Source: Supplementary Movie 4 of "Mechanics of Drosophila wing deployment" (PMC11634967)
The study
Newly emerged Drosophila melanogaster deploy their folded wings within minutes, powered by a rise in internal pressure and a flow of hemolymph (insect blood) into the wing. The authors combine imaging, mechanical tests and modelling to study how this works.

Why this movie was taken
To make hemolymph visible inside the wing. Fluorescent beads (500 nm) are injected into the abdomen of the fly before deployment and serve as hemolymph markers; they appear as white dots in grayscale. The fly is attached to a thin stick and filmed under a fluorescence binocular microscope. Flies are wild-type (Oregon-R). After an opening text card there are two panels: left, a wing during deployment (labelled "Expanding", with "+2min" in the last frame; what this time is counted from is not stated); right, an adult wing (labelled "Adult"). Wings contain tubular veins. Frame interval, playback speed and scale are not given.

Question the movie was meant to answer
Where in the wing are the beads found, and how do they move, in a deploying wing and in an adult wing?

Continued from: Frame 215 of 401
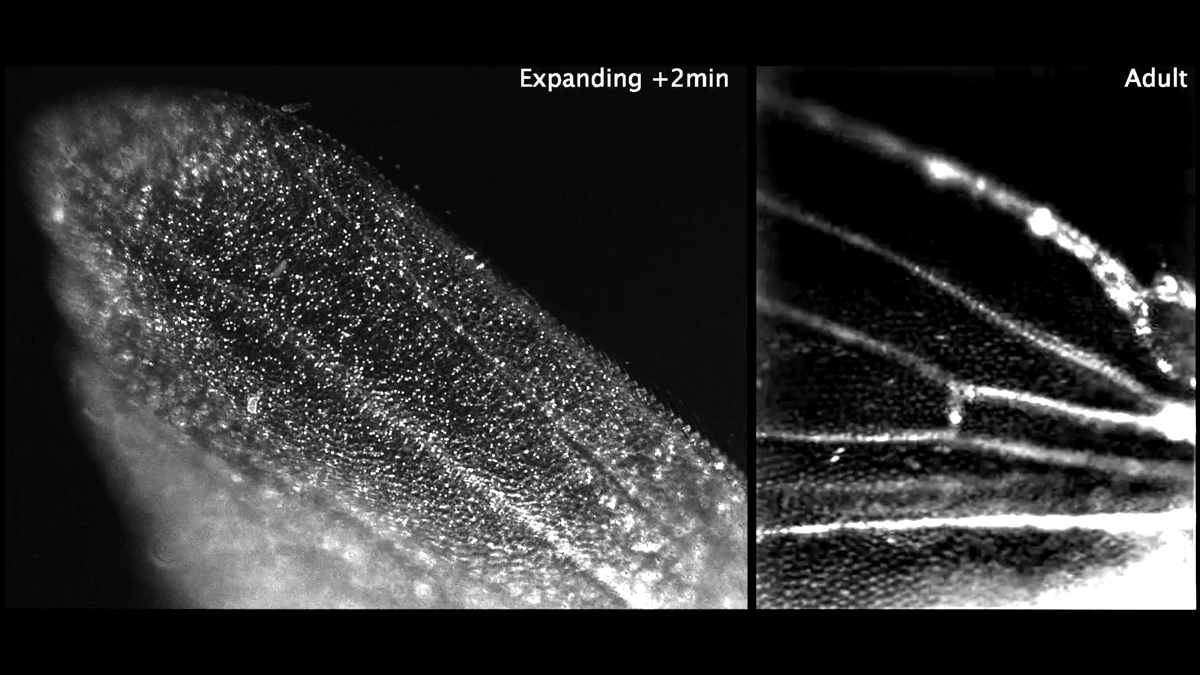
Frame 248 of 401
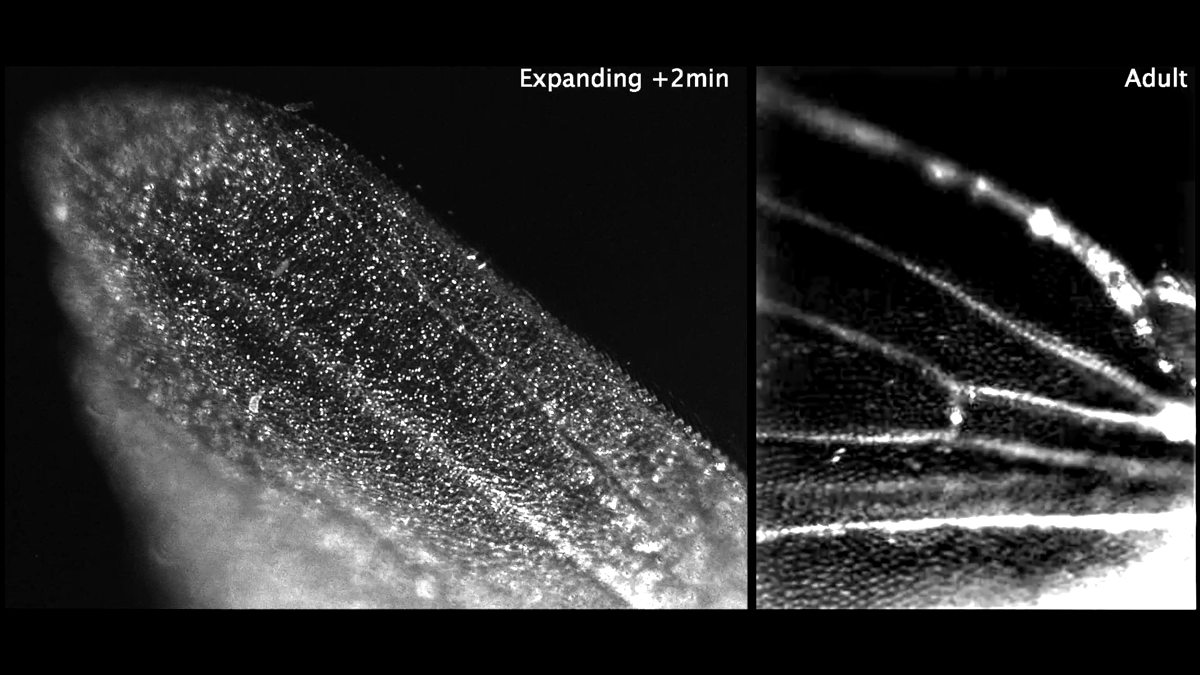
Adult hemolymph carries beads past other spots that stay lodged. In the anterior marginal vein, the large spot nearer the hinge and a small spot distal to it hold position, while the next bright patch toward the tip breaks up and returns dimmer at the same place. That patch therefore includes moving beads, perhaps passing over a dimmer fixed deposit. The bead train in probable L3 appears and vanishes again, and no beads spread into the neighbouring bonded regions. All of this is the earlier passage replayed, and flow direction is still hidden by the jumps between images.

In the deploying wing, dots remain between the veins, so the space between the two sheets stays open. The small swing of the blade about its hinge, and the change of some dots that goes with it, are also a repeat of images already seen. The veins toward the tip do not become measurably clearer and the outline holds, so nothing here shows the blade flattening further, and the beads show no coherent stream toward the tip.

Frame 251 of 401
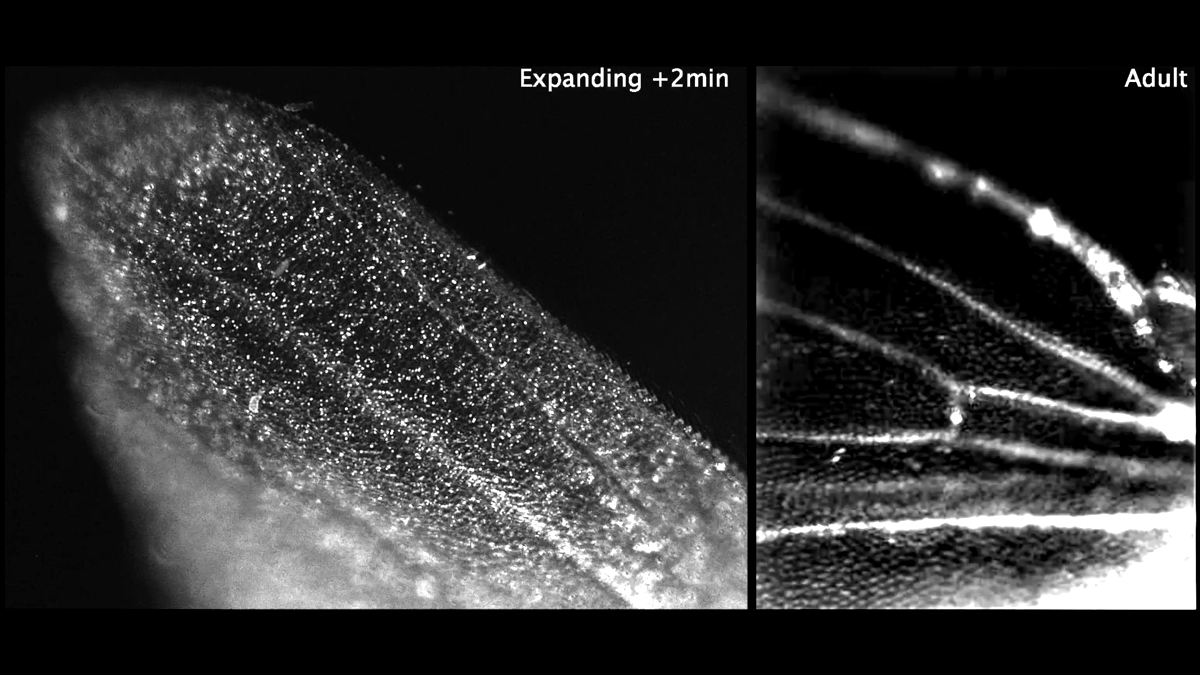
Neither wing visibly changed over these three frames. Beads in the deploying wing stay scattered between the veins, and those in the adult veins keep the same arrangement. Both panels are showing a held image, so the stillness does not show that hemolymph has stopped in either wing.

The adult blade does contain possible exceptions to vein confinement: a pair of bright spots lies just posterior to probable L4, distal to the anterior crossvein, with a fainter isolated spot behind probable L5, and none of them moves. They could be beads trapped as the sheets bonded, if marked fluid was there early enough, or simply particles on the wing surface. Either reading is compatible with a closed intervein region, because an open space should hold many scattered beads, as in the deploying wing, rather than a few isolated, fixed spots.

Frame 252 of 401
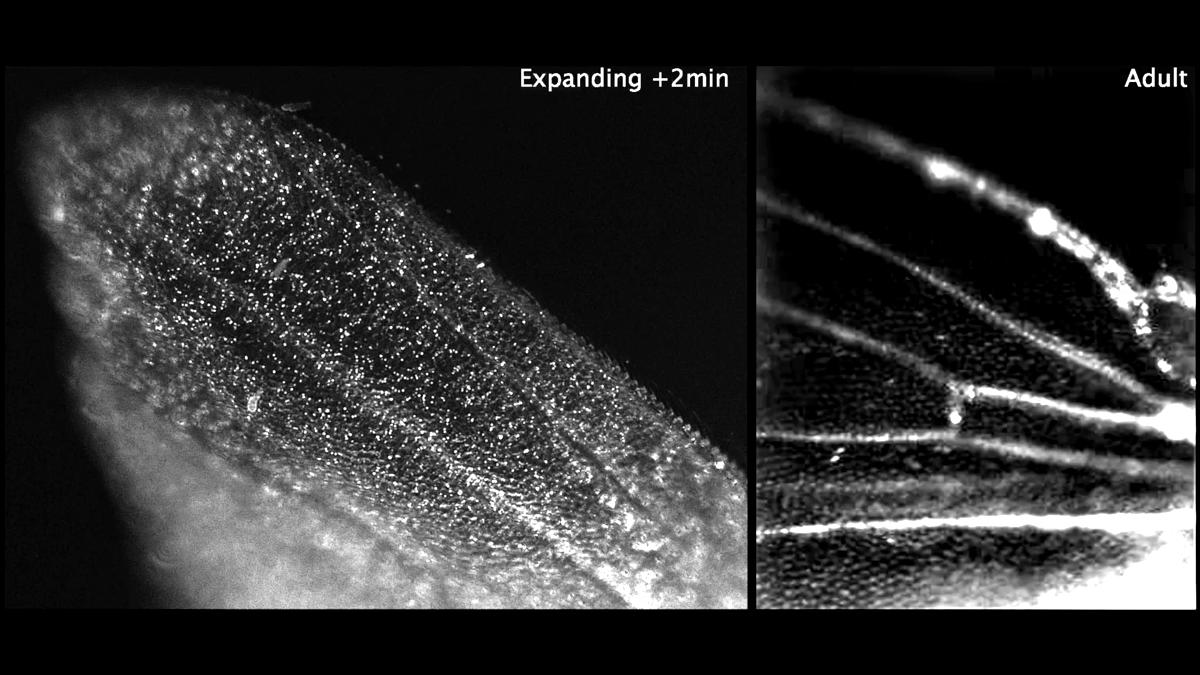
Hemolymph does not visibly do anything new in this single step: both wings jump back to the first image of their clips. In the adult the change from one held image to the next looks like a sudden regrouping of beads in the anterior marginal vein, which confirms that the preceding stillness was a held image, but the new arrangement is the one already seen at the start. The large spot and the small one distal to it stay put, and beads on either side of them differ between the two images, so the fixed spots do not block the vein.

Just hinge-ward of the large spot, the beads lie in two rough rows with a darker strip between them. They could be beads travelling around something in the lumen, perhaps the trachea, or beads slowed near the walls; one image cannot decide. L2 and the crossvein hardly change, and no beads enter the neighbouring bonded regions. Direction is still unreadable.

In the deploying wing, the blade swings slightly back to its starting position as its clip restarts. Beads remain spread between the veins, with no resolvable net flow.

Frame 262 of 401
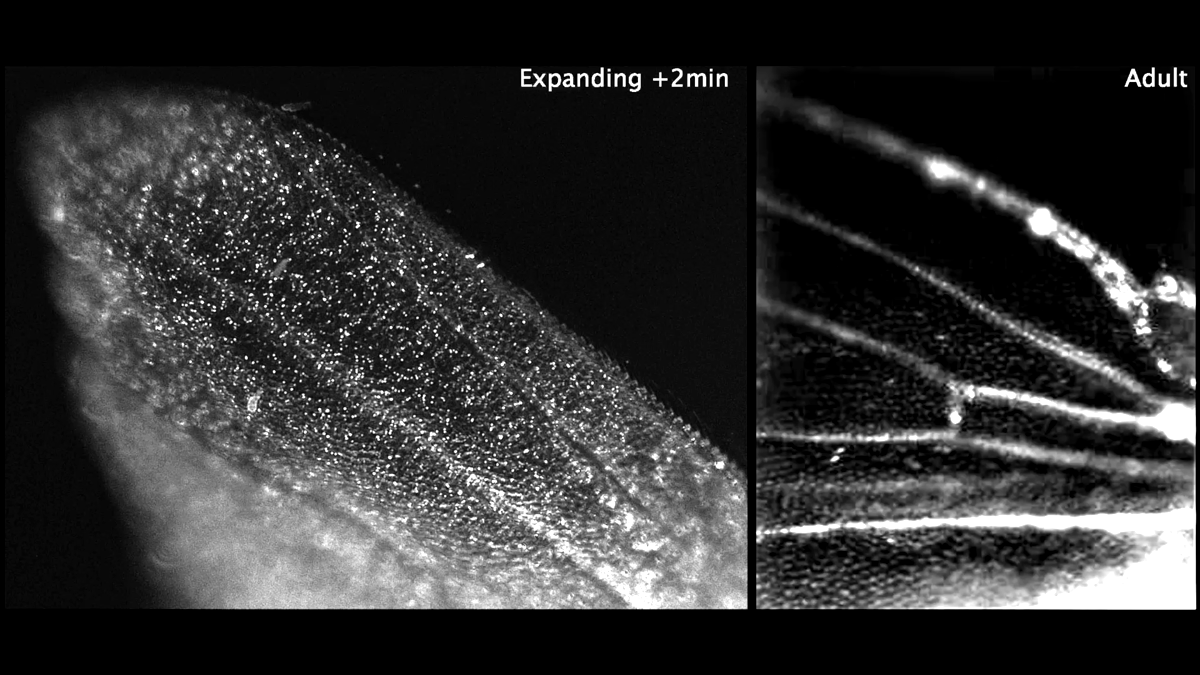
Neither wing visibly changed over these ten frames. The adult's beads keep the arrangement they had just jumped into, even in the anterior marginal vein where hemolymph was carrying them, so this is probably another held image rather than a halt in circulation. The deploying wing keeps its beads spread between the veins, which again shows open space but not filling.

The still adult view does show how unevenly beads are distributed within one vein. Probable L3 is bright from the hinge to the anterior crossvein and abruptly dimmer beyond it, with bright deposits at the junction and in the crossvein itself. Beads probably collect where the channel branches or narrows, though brighter proximal cuticle could contribute. The diffuse band between probable L4 and L5 is a weaker case for leakage out of the veins: it lacks the discrete, scattered beads of the deploying wing and may be cuticle autofluorescence or out-of-focus light.

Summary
A newly emerged fly opens its wing hydraulically. In other recordings of this study, internal pressure builds to about 2.5 to 3 kPa and drives hemolymph between two soft sheets held apart by pillars. From other work, the epithelial cells later leave and the cuticles fuse (PMC3538343), leaving veins as the open channels. The title card lasts until frame 101; both wings appear at 102. The deploying wing, labelled "+2min", is already broad and flat, with bead-like points scattered across its central blade, within and between probable veins. Most keep their place in the tissue from image to image, its area changes by less than one per cent and no drift toward the tip is resolved, so the movie shows hemolymph access, not filling.

In the adult, strong signal follows the veins. Beads regroup in the anterior marginal vein, come and go in probable L3 distal to the anterior crossvein, and change slightly along the edge of L5, while some spots stay fixed. No beads are seen crossing the intervein regions. The whole recording consists of three adult images and six deploying-wing images, each held for about 12 frames and looped to the end of the file. Later passages are replays, flow direction and speed are hidden, and without a frame interval no rates can be given.

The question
The movie answers the question partly: clearly for where beads are, weakly for how they move. In the deploying wing, beads lie both in veins and between them across the central blade (first seen at 102), although wing hairs may supply some of the finest dots and the posterior haze cannot be judged. Between successive images about 60 to 80 per cent of dots stay fixed in the tissue (102–177); the rest move or leave focus without a common direction. In the adult, beads are essentially confined to veins, and they move past fixed spots there (102–140, then repeated). Clipped display could hide faint beads between the anterior veins, and the saturated posterior hinge cannot be judged. This contrast supports the authors' conclusion about accessible space. Inflow during deployment, adult flow direction and both speeds remain unresolved. Only an already extended stage is seen, so the start of invasion and the moment of closure are missing.

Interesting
First, bright spots persist in the adult's anterior crossvein and at its junction with L3. Beads may lodge there, be engulfed by attached hemocytes, or the crossvein spot may be the single campaniform sensillum known there (PMC7252329). I am confident the spots are fixed, unsure of their cause. Uninjected controls and hemocyte markers would separate these.

Second, adult veins differ in visible traffic: beads rearrange in the anterior marginal vein, but L2 is mostly a string of fixed dots. Narrower lumens may carry less flow, or beads may be too sparse or fast to see. Confidence is low; high-speed bead tracking with measured lumen widths would test it.

Third, most dots in the deploying wing stay fixed in the tissue. In the authors' other movies the visible unfolding takes roughly one to two minutes, so if "+2min" counts from its start, filling may be nearly complete here; or the epithelium and pillars may hold beads while fluid passes. I am fairly sure no drift is resolved, unsure why. A soluble dye, smaller beads and confocal sections from the start of deployment would distinguish these.

